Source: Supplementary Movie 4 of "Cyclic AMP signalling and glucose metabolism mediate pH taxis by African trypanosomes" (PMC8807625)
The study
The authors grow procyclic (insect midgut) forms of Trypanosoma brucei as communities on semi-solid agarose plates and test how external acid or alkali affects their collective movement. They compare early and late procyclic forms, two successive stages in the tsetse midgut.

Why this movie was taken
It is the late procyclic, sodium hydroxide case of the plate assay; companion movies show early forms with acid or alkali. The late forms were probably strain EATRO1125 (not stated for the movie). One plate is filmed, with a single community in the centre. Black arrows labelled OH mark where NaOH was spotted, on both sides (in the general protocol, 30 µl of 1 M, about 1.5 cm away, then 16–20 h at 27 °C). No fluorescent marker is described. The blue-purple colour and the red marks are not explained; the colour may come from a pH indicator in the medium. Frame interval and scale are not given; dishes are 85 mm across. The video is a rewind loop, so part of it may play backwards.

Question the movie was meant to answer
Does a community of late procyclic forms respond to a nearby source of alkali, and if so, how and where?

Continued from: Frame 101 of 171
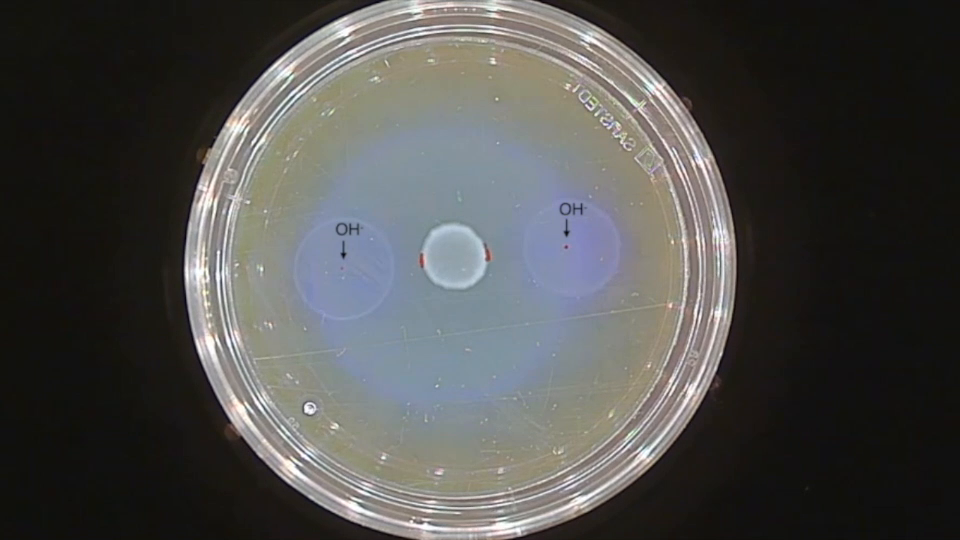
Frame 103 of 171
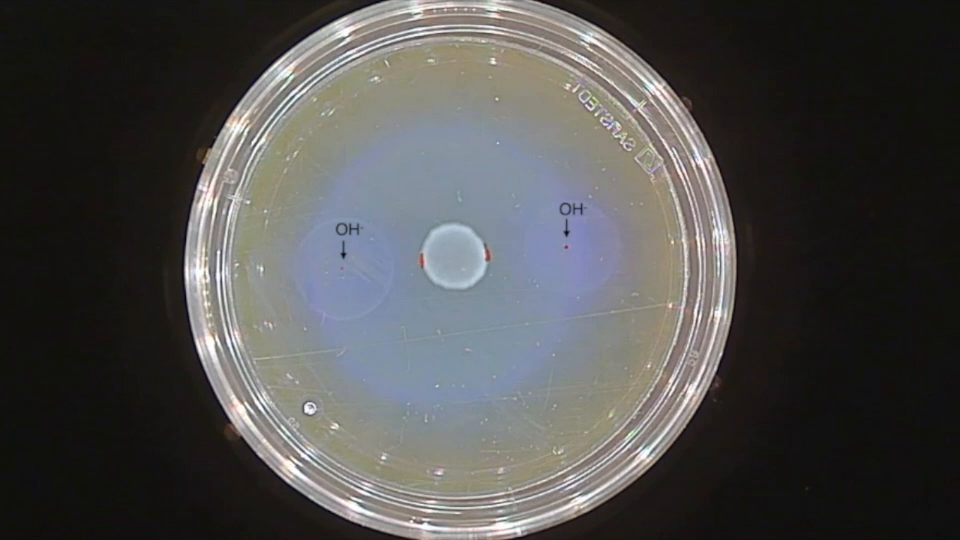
The late procyclic community is still waiting while the alkali sinks into the agarose. Its edge stays round and level with both red marks, and no group of parasites has left on either side.

Both drop outlines keep fading, as in the first pass. The right one is now almost gone, while a thin ring still surrounds the left, so the right drop seems to be absorbed at least as early. Yet in the first pass the parasites left the left edge first. Earlier absorption at the left source therefore probably does not explain its head start. The slightly shorter gap or local conditions at the rim remain possible, though rim visibility also depends on lighting.

The right spot still looks deepest in its outer half, but that half is fading too and lies across the edge of the fixed tinted zone, so it does not show where the hydroxide has gone. As a replay, this adds no new test.

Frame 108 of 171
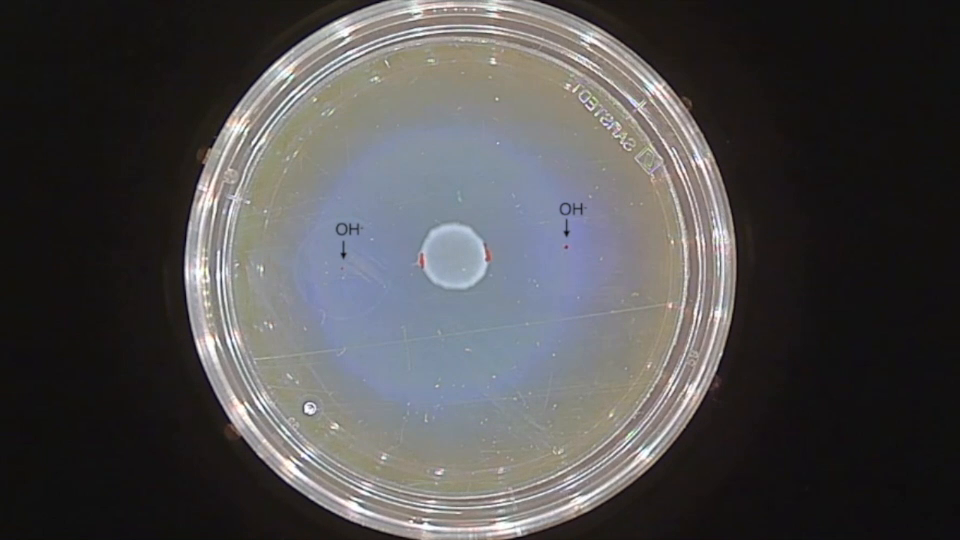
The late procyclic community begins leaving its left edge again: a tiny pale spur crosses the red mark toward the nearby alkali around the middle of this interval and persists, still under 1 mm long. In the first pass this spot grew into the longest projection, so the spur is probably the leading group of parasites rather than flicker. The right edge remains smooth, as does the rest of the rim.

The parasites depart while part of the left drop's lower rim is still visible, so complete absorption is not required. Hydroxide already spreading through the gel could provide the cue, though the tint cannot show the pH at the rim.

At the right source the tint keeps fading in both halves and the patch has lost its rounded boundary, yet no parasites have left toward it. A diffuse band still visible on its outer side is mostly the edge of the fixed tinted zone rather than alkali that has moved there.

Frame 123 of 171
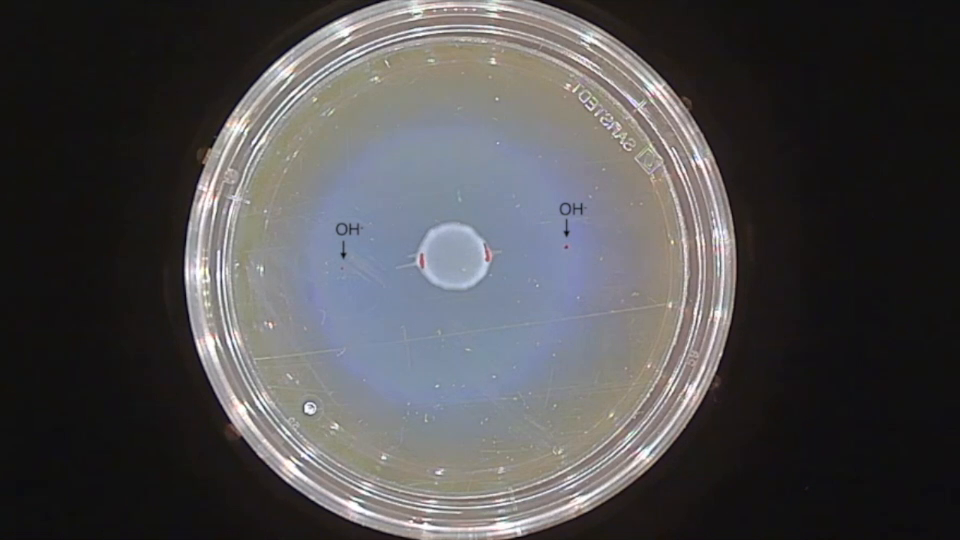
The late procyclic community sends parasites out on both sides again, the left groups well before the right. The main left spur lengthens steadily to about 3.5 mm, and a second, shorter tip emerges beside it and reaches about 2 mm. The right edge stays smooth until about the middle of the interval, then extends a tip of roughly 1.5 mm at a similar pace. The left lead therefore again reflects earlier departure, probably because enough cells sense the gradient or assemble sooner there.

All three groups head toward the spots rather than elsewhere, and the rest of the rim stays round. This fits groups of cells steering by pH, though surface guidance at the marked exits is still possible.

Meanwhile the last rounded trace of the left drop disappears and the added tint at both sources weakens further. Hydroxide there is probably being diluted and buffered, so parasites keep advancing as the visible alkali signal weakens. This repeats the first pass and adds no second test.

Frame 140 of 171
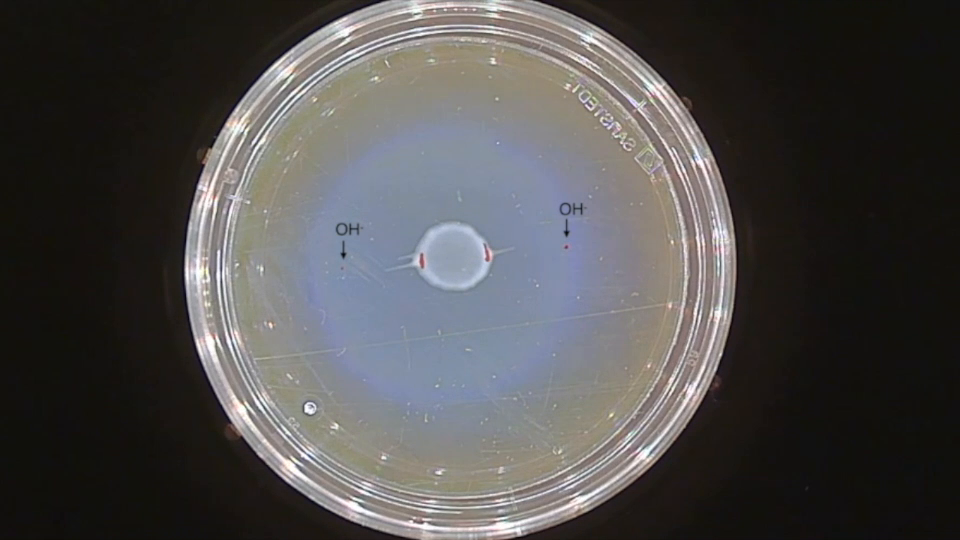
The late procyclic community keeps feeding parasites into all three outgrowths, repeating the middle of the first pass. Measured from the original rim, the main left projection lengthens from about 3.5 to 5.5 mm, the branch beside it from about 2 to 3.5 mm, and the right one from about 1.5 to 3.5 mm. The right group keeps pace, and its shorter length still reflects later departure. At least two groups travel separately and almost parallel on the left.

The bases widen slightly while the rest of the rim stays smooth and round. Cells are therefore probably joining from the facing edges, with division perhaps adding some, rather than the whole population spreading.

Little of the added alkali tint is left, so continued advance needs no visible new pH change. The main paths enter the spots' directions but point about 10 degrees to one side of the spot centres, both rotated in the same sense. Early communities in the companion movies curve the same way, and a consistent curvature is known for other procyclic projections (PMC7426175), so this tilt is probably built into how the parasites move. The paths also run within a few degrees of a long scratch elsewhere on the plate, so surface guidance is not excluded. As a replay, this adds no second test.

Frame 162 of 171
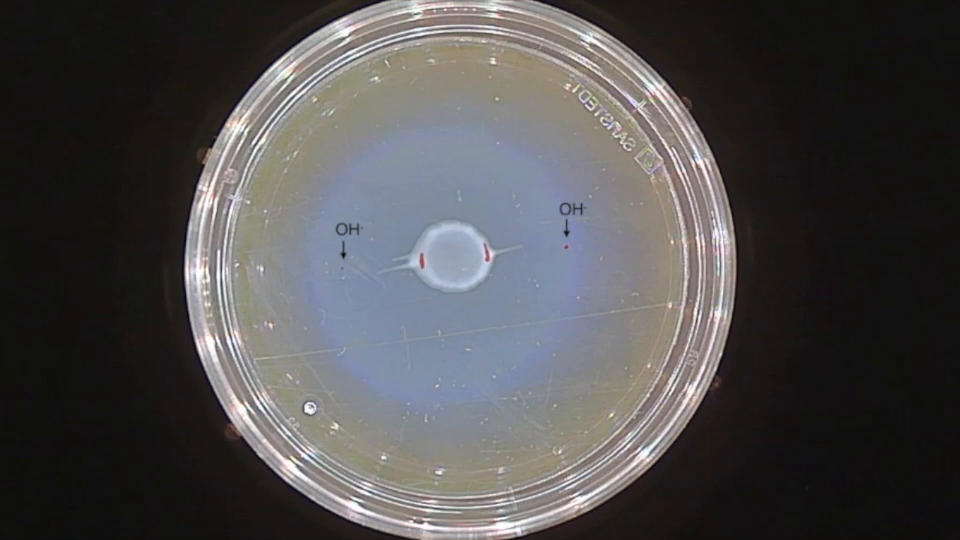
The late procyclic community is still extending toward both alkali sources, but the advance slows. Each main tip gains only about 1 mm over an interval slightly longer than the last, when each gained roughly 2 mm, and the shorter left branch creeps outward beside its neighbour. Slowing at this stage occurs in both forward passes, as expected of one recording replayed, so it belongs to the original sequence, although uneven image timing could still cause it.

Parasites continue to build up at the exits: both bases broaden into tapered shoulders while the rest of the rim expands only marginally. Recruitment, and probably division, may therefore be outpacing migration at the tips, perhaps because the gradient is flattening or surface fluid is limiting. The nearly unchanged tint cannot decide between these.

The longest left tip now meets the streaks in the former drop area without visibly turning along them. This weakens simple guidance by surface grooves, but contact has only just begun.

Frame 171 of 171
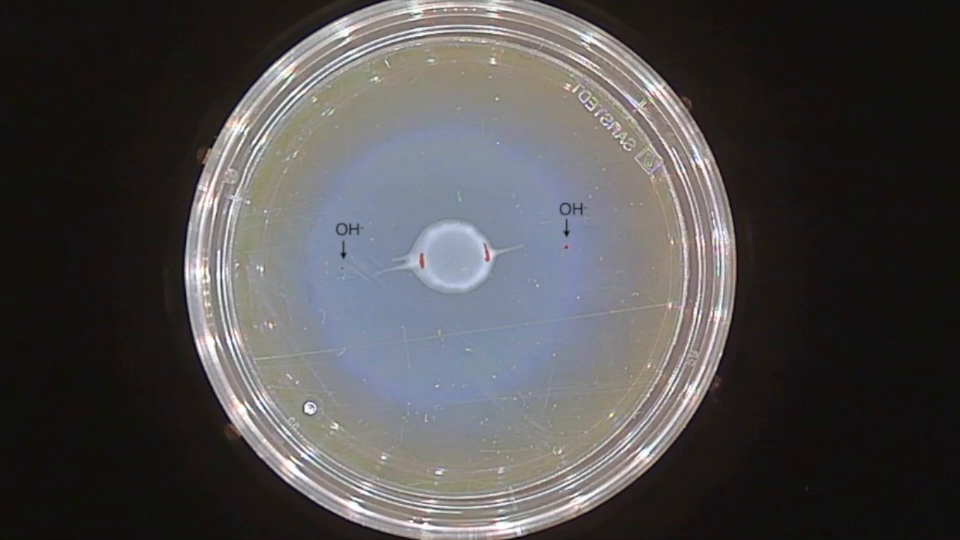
The late procyclic community ends the movie with parasites still edging toward both alkali sources. Each main tip gains less than about 0.5 mm, roughly the slowed pace of the last interval, while the shoulders thicken slightly and the rest of the rim barely expands. The movie stops before showing whether the outgrowth would halt, and the indicator tint is essentially unchanged.

Late forms therefore can mobilise: after a delay, small groups leave only the edges facing NaOH, while most cells stay in the community. In other work, procyclic collective migration on plates depends on cyclic AMP signalling at the flagellar tip: losing CARP3 abolishes it, and the adenylate cyclase ACP5 is classed as promoting it, although not every ACP5 experiment agrees (PMC9481589). Here, a few cells may detect the pH gradient through that pathway and bias their swimming, and others follow.

The longest left tip has not visibly turned along the streaks it meets, but contact remains brief. Outgrowth toward two opposite sources favours attraction to alkali, though one plate without an untreated control cannot prove it.

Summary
A late procyclic community mobilises small groups of parasites toward alkali while most cells stay put. Flagellated cells crowded on moist agarose can move collectively, and they excrete acidic end products that probably shape local pH. In other work late forms show no collective migration on plates (PMC4214818). Frame numbers are the only clock.

In the first pass NaOH drops soak in and their tint spreads and fades. The community stays round until a spur leaves the left edge at frames 8–10. A second left tip follows by frame 18 and a right tip by about 20; by frame 24 they measure about 3.5, 2 and 1.3 mm. Outgrowth then slows and the bases thicken, probably through recruitment and division.

Outgrowth peaks near frame 77; the movie then rewinds three to four times faster until frame 98 and replays forward. The left spur returns by frame 106 and the right tip by about 117. By frame 171 the main projections measure roughly 6.5 mm (left) and 5 mm (right). The apparent withdrawal was playback, not retreat, and the replay is not a second experiment.

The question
Yes: late forms respond by sending narrow projections toward both sources, only from the facing edges, after a delay. The rest of the rim expands only slightly. Frames 1, 24 and 171 show this; 103 and 108 bracket the replayed departure.

The movie clearly shows outgrowth toward alkali but only partly answers how. Outgrowth on two opposite sides favours attraction by a pH gradient, but sensing, individual swimming and local pH are not visible. In companion movies of early forms, projections facing NaOH lengthen and neighbouring tips bend toward it, whereas those facing HCl do not lengthen and neighbours bend away. That makes added fluid alone an unlikely attractant, at least for early forms. There is no neutral-drop or sodium control for late forms, and surface guidance is not excluded. The broad tinted zone around the community also appears on the acid plate, so it does not report alkali or the parasites' acid. The response is limited: few exit sites, with most cells remaining behind.

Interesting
1. Two left projections stay separate and nearly parallel, and all three paths are rotated a few degrees from radial in the same sense. Each left group may acidify its surroundings and repel the other, while the shared tilt probably reflects the consistent curvature known for procyclic projections (PMC7426175). Surface structure could also contribute. Confidence is low to moderate. Test with calibrated pH imaging, stronger buffer and smooth plates.

2. The longest left projection ends about 2.5 mm inside the former drop area, and the right reaches about its near margin, after the visible alkali has faded. Parasites may follow a weak remaining gradient, or their own acid may sustain one. Position is fairly certain; cause is not. Test by mapping pH along the projections and re-buffering the gel after departure.

3. Very few exits form along each facing edge. A minority of responsive cells may lead, perhaps early-like forms: in other work, late procyclic colonies can carry a narrow ring of cells bearing the early marker GPEET at their edge (PMC4214818). Rim geometry may instead choose the site. Confidence is low. Test with stage markers at tip and centre, single-cell tracking, and regrowth of communities from tip cells. Mutants lacking CARP3 would test whether cyclic AMP signalling is needed.

